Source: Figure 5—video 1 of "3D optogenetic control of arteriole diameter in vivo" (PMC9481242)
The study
The authors express the red-shifted excitatory opsin ReaChR in vascular mural cells of mice (PDGFRβ-Cre crossed with floxed ReaChR-mCitrine), and use light to control the diameter of brain arterioles while imaging them through a cranial window by two-photon microscopy.

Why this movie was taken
It belongs to the tests of stimulation laser power. Surface vessels of the cortex in an opsin mouse are filmed in a single panel; the grey signal is Texas Red-dextran injected into the blood, which labels the vessel lumen. A second laser (1040-1045 nm), split into several spots by a spatial light modulator, delivers more than one light pulse (pulses are typically 100 ms), here at about 230 mW total; powers used in the study were typically 50-200 mW per vessel. The red arrow is not explained in the caption; it probably marks the stimulated site. The image darkens briefly at each pulse because shutters protect the detectors. Field 218 x 188 µm; playback is 4x real time; imaging was usually 3.75 frames per second; no clock is printed.

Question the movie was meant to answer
What happens to the vessel, at the stimulated site and along its length, after light pulses at this laser power?

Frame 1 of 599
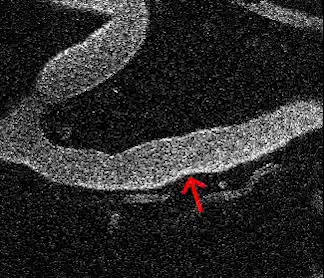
The main vessel is probably a pial arteriole on the cortical surface, a resistance vessel that helps set blood flow into the tissue below. Its endothelial tube is normally wrapped by rings of smooth muscle, which are unlabelled here. Texas Red-dextran fills only the plasma, so the movie reports the lumen, and wall contraction must be read from its narrowing.

Arteriolar muscle normally holds partial tone: membrane depolarization opens voltage-gated calcium channels, and calcium drives myosin to shorten the cells. In this mouse the mural cells should carry ReaChR, a light-gated cation channel, so a pulse should depolarize them and trigger the same pathway without neurons or transmitters. The test is how strongly the muscle squeezes at about 230 mW, whether constriction stays at the stimulated site or spreads, perhaps through gap junctions, and whether the vessel relaxes afterward.

For now the vessel looks open and at rest. Its lumen is continuous, roughly 27-29 µm wide near the arrow, the probable target, and about 23-32 µm elsewhere, with no focal pinch. The shallow notch in the opposite wall and the step beside the arrow are baseline contours to compare against later. Dye stays within the vessels, so there is no sign of leak. Thin neighbouring microvessels and a separate vessel at the field's edge offer within-field comparisons; the large curving limb probably joins the arteriole at the bend, so it may share its responses.

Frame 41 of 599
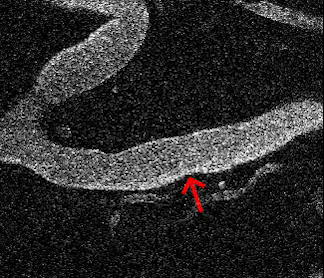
The arteriole holds its resting tone over these roughly 5.5 s (3.75 acquired images per second, each shown twice). The lumen stays within a few tenths of a micrometre of its starting width beside the arrow and along the straight segment, and only the stretch nearest the bend widens slowly, by about 1.5 µm. The muscle is therefore probably keeping calcium entry and removal, and so myosin force, close to balance against blood pressure.

Pial arterioles often show spontaneous vasomotion near 0.1 Hz. Only about half of one such cycle would fit in this window, so slow oscillation is not excluded, and the drift near the bend may be part of one. Any later narrowing must therefore be judged by its timing after a pulse and by its spread. The scanning laser is also not visibly constricting the vessel through ReaChR. No constriction has followed a pulse so far, and none of the frames shows the darkening that marks one, so this is best read as pre-stimulus baseline.

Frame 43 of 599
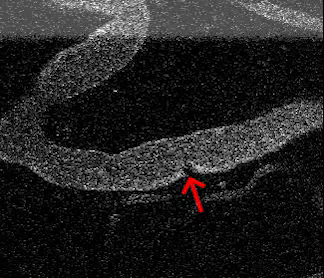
Plasma dye vanishes from a small notch at the stimulated wall almost as soon as the first visible light pulse arrives, marked by the bright band and dimmed image. The notch is one-sided, sharp and about 5 µm deep at the arrow, while the facing wall and the segments on either side keep their resting outline. The response is therefore strictly focal so far.

ReaChR has probably depolarized the few muscle cells under the spot, which would open calcium channels and start the slower steps toward myosin shortening. A notch within about one acquired image (roughly 0.3 s) is, however, very fast for smooth muscle, and whole muscle rings would draw in both walls. Direct heating, a small bubble or injury from the strong beam, or local loss of dye signal, explains it better than contraction; a notch that broadens into a ring would argue for muscle.

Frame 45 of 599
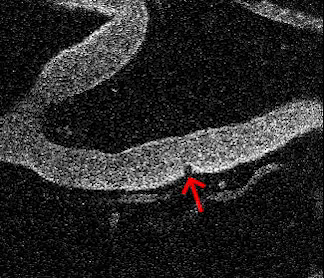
The muscle under the arrow has not yet tightened into a ring. The notch persists after the pulse at about the same depth. Full Texas Red signal has returned along the vessel and the cleft remains, so shutter dimming alone cannot explain it. Away from the cleft the lumen keeps its resting width. The facing wall shows at most a slight kink, within its usual wobble, so no spread along the arteriole is visible.

Only about one new image, roughly 0.3 s, separates these views, which is early for smooth muscle. ReaChR current is fast, but calcium must still activate myosin light chain kinase, and force must build before the lumen narrows measurably. The muscle may be in that latent phase now.

The cleft was not there before the pulse, although it sits beside the step in the resting outline, so it is an effect of the light rather than wall shape. A small heated or bubble-filled pocket, or dye displaced from the wall, remains likelier than muscle shortening. No dye escapes around it, so there is no sign of rupture.

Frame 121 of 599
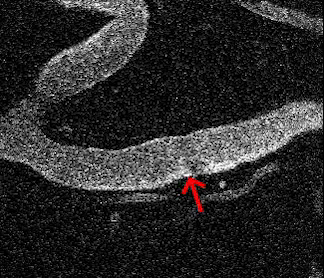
The arteriole's muscle contracts weakly along its whole visible length and then relaxes. Over these roughly 10 s (each image shown twice), the lumen narrows by about 1.5-2.5 µm, or 4-9% on most stretches. Narrowing is half complete about 1 s after the pulse near the target and peaks there at about 2-3 s. The stretch farthest from the bend and the curving limb peak later, at about 6-8 s. The separate vessel at the field's edge keeps its width, which argues against a focus shift. The order fits a conducted constriction: in rat mesenteric arteries, depolarization passes between muscle cells through gap junctions and constriction follows (PMC6169741). Light or heat acting directly on more distant muscle is also possible. The trigger may be ReaChR, but opsin-free mice in this study also constrict at 265-280 mW.

The target forms no tight ring, yet its facing wall stays kinked inward by about 1.3 µm after the neighbouring wall has recovered. Most of the main vessel ends at or slightly above its resting width, while the curving limb is still narrow.

The sharp cleft closes within about 2 s. From about 3-6 s after the pulse a dye-poor patch grows just inside the wall, reaching about 10 µm along it and 7 µm deep. Adhering platelets or blood cells, a local eddy or endothelial swelling could explain it. No dye has clearly leaked.

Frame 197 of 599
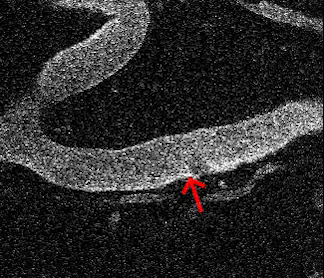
The arteriole now seems to hold something against its endothelium at the target, while its muscle has relaxed from the brief constriction. Over these roughly 10 s (each image shown twice), the dye-poor patch stays beside the arrow and grows slowly to about 12 µm along the wall and 8-9 µm deep. Free cells or a flow eddy should shift or wash away, so its persistence weakens a disturbed-flow reading and favours a small adherent plug, probably platelets sticking to irritated endothelium. Such a plug excludes dextran and interrupts the bright marginal plasma, which is normally poor in red cells. Local endothelial swelling or an inward wall bulge could look similar, since neither cells nor wall are labelled.

The facing wall does not move in to meet the patch. The main vessel rests slightly wider than before the pulse, by about 1-2 µm on many stretches, and the curving limb regains most of its lost width. The muscle may be rebounding to slightly lower tone after contracting, although a slow drift in vasomotor tone is also possible. No dye pool forms outside, so the barrier appears to hold for large dextran.

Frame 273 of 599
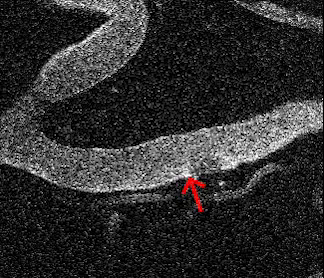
The arteriole's muscle stays relaxed, while the disturbance at its inner wall lengthens. Over roughly 10 s (each image shown twice), the facing wall does not move inward and the lumen keeps its slightly enlarged width, about 28-33 µm along most of the main vessel, so no new local or conducted constriction develops.

The dye-poor patch remains attached just past the arrow. Its length grows from about 13 to 19 µm, entirely on the side away from the bend, while it stays 7-9 µm deep, and the bright marginal plasma now begins beyond it.

Slow spread along the wall fits platelets adding to a thin adherent plug. In other laser-injury studies such plugs often extend downstream, so flow may run away from the bend, but direction is unresolved here. Endothelial swelling or a thin slow-flow zone remains possible. No dye pools outside, so there is still no sign of barrier rupture.

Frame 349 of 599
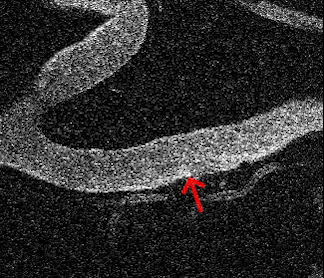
The disturbance at the target's inner wall reaches its greatest length and then begins to thin, while the arteriolar muscle stays relaxed. Over roughly 10 s (each image shown twice), the dye-poor patch stretches to about 20 µm along the wall, away from the bend, and stays 7-9 µm deep for the first 5-7 s. Texas Red plasma then refills much of it, so that by the end it is shallower and fainter but still clearly dimmer than resting plasma. Its edge nearest the arrow has also moved a few micrometres along the wall, and bright marginal plasma again runs close to the arrow.

Refilling without any widening of the lumen suggests that whatever excluded dextran is thinning, sliding or leaving the wall. A small, loosely held platelet aggregate could be drawn out and shed by flow before fibrin stabilizes it, and a slow-flow zone or endothelial swelling could also subside. The late reversal shows that any plug is not yet stable.

The facing wall stays put, and the lumen keeps its width at the target and beyond. No local or conducted constriction develops, and no dye pools outside, so the barrier shows no sign of lasting rupture.

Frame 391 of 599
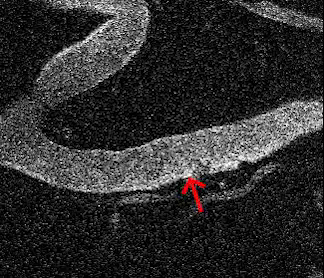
The arteriolar muscle still holds steady, relaxed tone. Over roughly 5-6 s (each image shown twice), the facing wall stays put, and the lumen keeps its width at the target and along the vessel, about 1-2 µm above the first baseline on many stretches. No pulse's darkening appears, so the muscle is probably balancing calcium entry and removal at this slightly lower tone.

The inner surface at the target has not recovered. A thin dye-poor strip about 20 µm long and 4-5 µm deep persists at first, then contracts to a patch about 10 µm long just past the arrow. Plasma there remains up to about 40% dimmer than at rest, so the defect is lasting rather than noise, although it is far smaller than at its peak. A remnant of adherent platelets or slightly swollen endothelium could each produce it.

No dye pools outside the wall, so the barrier still appears to hold large dextran.

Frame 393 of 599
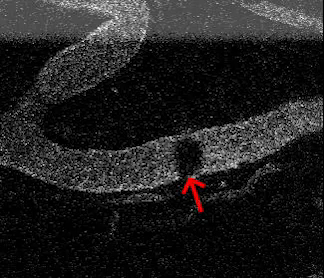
A second light pulse abruptly drives Texas Red signal out of the plasma at the target, while the arteriolar muscle has not yet visibly tightened. In the one new acquired image (about 0.3 s), a rounded void about 17 µm along the vessel opens beside the arrow and spans most of the lumen. A thin rim of plasma persists along the facing wall. Both walls keep their resting outline, and the segments on either side stay close to their width before the pulse.

Myosin-driven narrowing would draw the walls inward, and within this time smooth muscle could barely begin. Local heating is more likely, either forming a gas or vapour bubble that displaces plasma or bending the imaging light. Bleached dye should wash away within milliseconds if flow is brisk, so bleaching would require slowed flow. A platelet plug could hardly assemble this fast.

The first pulse's cleft was probably a smaller version of this loss of dye signal. No dye leak is visible.

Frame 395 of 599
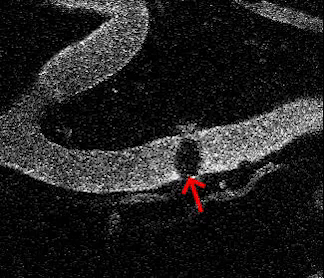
The arteriole's barrier is probably failing at the target: a haze of Texas Red-dextran now lies just outside the facing wall, opposite the arrow, reaching up to about 10 µm into the tissue. Its signal rises several-fold there while the tissue farther along the same wall does not change, which favours early plasma leakage through damaged endothelium over a focus shift. A haze that spreads would settle it.

The void stays put about 0.3 s later (one new acquired image), now a sharper oval about 15-17 µm along the vessel and 23 µm across it, spanning most of the lumen. Thermal lensing or a vapour bubble should vanish soon after the pulse, so both of my earlier readings weaken. A trapped gas bubble or heat-coagulated blood fits better, as would bleached plasma if flow has stalled.

The muscle shows no ring constriction here, as the walls are not drawn inward, and the neighbouring segments lose at most 1-2 µm. Contraction driven by ReaChR or by the injury may only be starting.

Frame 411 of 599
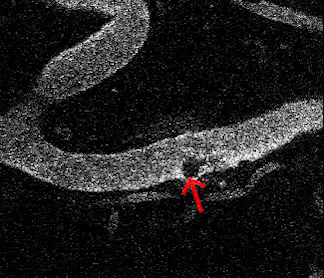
The arteriole's muscle is now contracting along the whole visible vessel while plasma leaks at the target. Over about 2 s (each image shown twice), the lumen narrows by about 12-14% on the bend side of the target (from about 32 to 28 µm near it and 28 to 24.5 µm at the bend), by about 7% on much of the other side, and by about 5% in the curving limb, where it starts later. The separate vessel at the field's edge does not narrow. This pace suits smooth muscle, and the order suggests spread from the target, perhaps through gap junctions. ReaChR, heat and injury could each have started it; opsin-free mice in this study also constrict widely at 265-280 mW. The target itself is hard to judge behind the void and the haze, and its muscle may be damaged.

The compact haze outside the facing wall broadens to tens of µm along the vessel and grows fainter. That fits a burst of Texas Red-dextran spreading outside the vessel better than a focus shift.

The void shrinks fast at first, then slowly, to about 11 µm against the arrow-side wall, and plasma refills the rest. Staying put as plasma returns argues against stalled, bleached plasma. A collapsing gas bubble leaving heat-coagulated blood or adherent platelets is more likely.

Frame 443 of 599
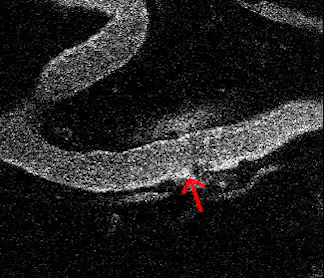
The arteriole's barrier is still open. Over about 4 s (each image shown twice), Texas Red-dextran outside the facing wall first brightens as a compact patch opposite the arrow, then spreads into a plume roughly 50 µm long that reaches about 15 µm from the vessel. Renewed brightening followed by spread implies that pressurized plasma keeps escaping through damaged endothelium. A thin dark gap separates part of the plume from the lumen, probably unlabelled muscle wall, which would place the dye in the perivascular space. The exact breach is not resolved and may lie out of plane.

Plasma meanwhile refills most of the void, leaving a faint gap of about 5 µm at the arrow-side wall, consistent with a shrinking bubble or dispersing debris.

The muscle's constriction peaks along the vessel during this interval. The stretch just on the bend side of the target is narrowest, about 15% below its width before the pulse, some 3-4 s after it, and then starts to relax; the bend stays about 16% narrow, and the curving limb is still tightening. The squeeze forms no closing ring at the target and does not stop the leak.

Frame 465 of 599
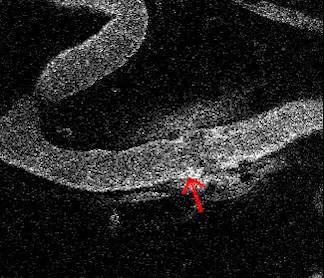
The arteriole is now leaking on both sides of the target, and Texas Red-dextran fills a pocket outside the arrow-side wall. Over about 3 s (each image shown twice), the mostly dark space between the arteriole and a neighbouring microvessel fills, fastest in the first half of the interval. The pocket extends about 50 µm along the vessel and up to 15-20 µm outward. Its outer limit follows the microvessel, which was there from the start, so plasma may be held briefly between the two vessel walls or within a shared perivascular sheath. The facing plume has no such edge and grows broader and more diffuse, mainly along the wall away from the bend.

A rounded spot several µm across stays dark within the pocket: perhaps a cell, clot or gas bubble that excludes dextran. In laser-ruptured cortical arterioles, plasma leaks far longer than red cells, probably through a porous clot (PMC3197572), so prolonged plasma escape need not mean a wide hole.

The muscle near the target is slowly relaxing from its peak constriction, while the curving limb remains about 10% narrow. A dim band crosses the target lumen, clear only at the end; it could be early clotting, shadowing or noise.

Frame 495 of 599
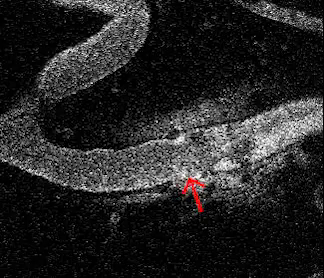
The injured arteriole is probably starting to form a clot inside the lumen just beyond the target. Over about 4 s (each image shown twice), dimmer, mottled content replaces bright marginal plasma along the arrow-side wall. The edge of the bright plasma retreats from about 20 to 40 µm past the arrow, most clearly midway through, then forms a slanting front partway across the lumen. Platelets and trapped blood cells exclude dextran, so a growing aggregate would look like this. The bright island left behind, about 15 µm long, stays put, as expected of plasma caught in a plug. This favours the clotting option for the earlier dim band, although disturbed flow or a focus shift remains possible.

The breach is not visibly sealed: dye keeps spreading outside both walls, mainly away from the bend, and on the arrow side it now passes beyond the neighbouring microvessel, so the pocket loses its sharp outer edge. Whatever confined the plasma there holds it only briefly.

The muscle goes on relaxing. The bend regains about 2 µm and the stretch beside the target about 1-2 µm, while the curving limb stays near its narrowest, so the constriction fades last in the part of the vessel it reached last.

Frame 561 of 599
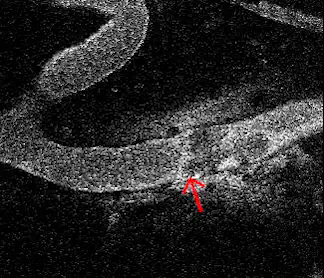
The arteriole keeps spilling plasma while its lumen at the target fills with what is probably a loose, shifting clot. Over roughly 9 s (each image shown twice), Texas Red-dextran outside the facing wall spreads gradually along the vessel toward the bend and farther into the surrounding space. The arrow-side haze also grows broader and more diffuse, so nothing has visibly sealed the breach.

Inside, a dye-poor patch near the facing wall enlarges until mottled, dimmer content nearly crosses the lumen. This fits platelets and trapped blood cells excluding plasma. The bright island stays put, but the sharp plasma front beyond it blurs late and brighter plasma extends back around a dim core, so plasma probably still percolates through. Full occlusion is not shown, as flow is unresolved; in other laser-ruptured cortical arterioles the vessel stayed open and flowing (PMC3197572).

The constriction is now nearly over in the main vessel, where the stretch toward the bend returns to within about 1 µm of its width before the pulse. The curving limb lags, still 5-9% narrow. The muscle away from the target can therefore contract and relax, while the target's own muscle, hidden by leaked dye, cannot be judged. Injury, not controlled focal constriction, dominates at this power.

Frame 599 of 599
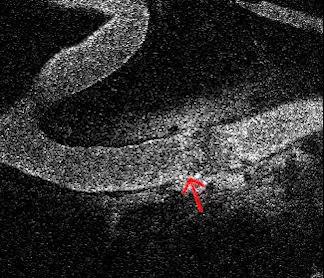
The injured arteriole ends the movie with plasma back in the segment beyond the target, but with a loose barrier probably still spanning the lumen. Over roughly 5 s (each image shown twice), Texas Red-dextran fills the dim core beyond the arrow and merges with the bright island within the first 2-3 s. A dye-poor band about 10-15 µm wide stays just past the arrow, sharpest early and blurred by the end. Platelets and trapped cells may form a porous plug there that holds back red cells, leaving brighter plasma beyond, although flow is unresolved and shadowing is possible.

The island's merging corrects my idea of plasma firmly trapped in a clot.

Dye persists outside both walls. It has levelled off along the facing wall away from the bend but still creeps toward the bend and spreads on the arrow side, so leakage may be slowing but sealing is not shown. The muscle has relaxed along most of the main vessel, within about 1 µm of its width before the second pulse where it can still be measured, and the curving limb is still about 5-7% narrow. At this power the pulses produced local injury and leak together with a weak, widespread, reversible constriction rather than controlled focal narrowing.

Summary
Arteriolar smooth muscle normally sets vessel diameter: depolarization admits calcium, and calcium drives myosin to shorten the cells. ReaChR should let light start this process. Times assume 3.75 acquired images per second, each shown twice.

The vessel, probably a pial arteriole, held a lumen of about 23-32 µm until the first visible pulse (about 6 s). A cleft in the plasma signal appeared at the target and vanished within about 2 s. The whole visible vessel then narrowed by about 4-9% on most stretches, peaking 2-3 s after the pulse near the target and at 6-8 s in the curving limb, and relaxed. The main vessel settled slightly wider than before. A dye-poor patch formed along the target's inner wall, grew to about 20 µm long, and faded incompletely by about 52 s.

The second visible pulse (about 52 s) opened a void across most of the lumen, probably through heating. Texas Red-dextran escaped past the facing wall within a second, formed a plume by 59 s, and filled a pocket on the arrow side by 62 s. The vessel narrowed again, by up to about 16% on the bend side after 3-4 s and by 10-12% in the curving limb after 7-9 s, then slowly relaxed. From about 66 s, mottled, dye-poor material, probably loose clot, disturbed the lumen. At 80 s leaked dye and a dim band remained.

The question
At about 230 mW, the pulses injured the vessel at the target and set off a weak, widespread, reversible constriction instead of a focal pinch. The first pulse left a local disturbance without visible leak and a small narrowing that came and went (frames 43-121). The second produced the void and leakage on both sides (frames 393-465), a stronger narrowing (strongest near frames 411-443), then probable clotting (frames 495-599). A separate vessel in the field did not narrow, so focus drift is an unlikely cause.

The movie cannot say whether ReaChR caused the constriction. Opsin-free mice in the same study constrict over long stretches at 265-280 mW and not at about 200 mW, so heat or injury could suffice here. Leaked dye hides the target's own wall late, and one vessel at one power gives no damage threshold.

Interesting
1. The first pulse may have primed the wall for failure. The lasting dye-poor patch could be adherent platelets or swollen endothelium. The patch is clear; its identity and role are uncertain. Labelled platelets and endothelium, with single versus repeated pulses in opsin-negative mice, would test this.

2. The constriction travelled. Distant stretches narrowed later, and the curving limb recovered last, as expected if depolarization passes between muscle or endothelial cells through gap junctions (shown in rat mesenteric arteries, PMC6169741). The delay is fairly certain; the carrier is not. Calcium imaging of mural cells with and without a gap-junction blocker, in opsin and opsin-free mice, would separate conduction from direct heating.

3. The squeeze did not stop the leak. Plasma kept escaping for over 20 s, as in laser-ruptured cortical arterioles, where bleeding is limited by clotting and the early clot may be porous to plasma (PMC3197572). Muscle at the target may have been killed by heat; I am unsure, because leaked dye hides it. Imaging mCitrine mural cells and labelled platelets at the target would show which cells survive and what seals the breach.

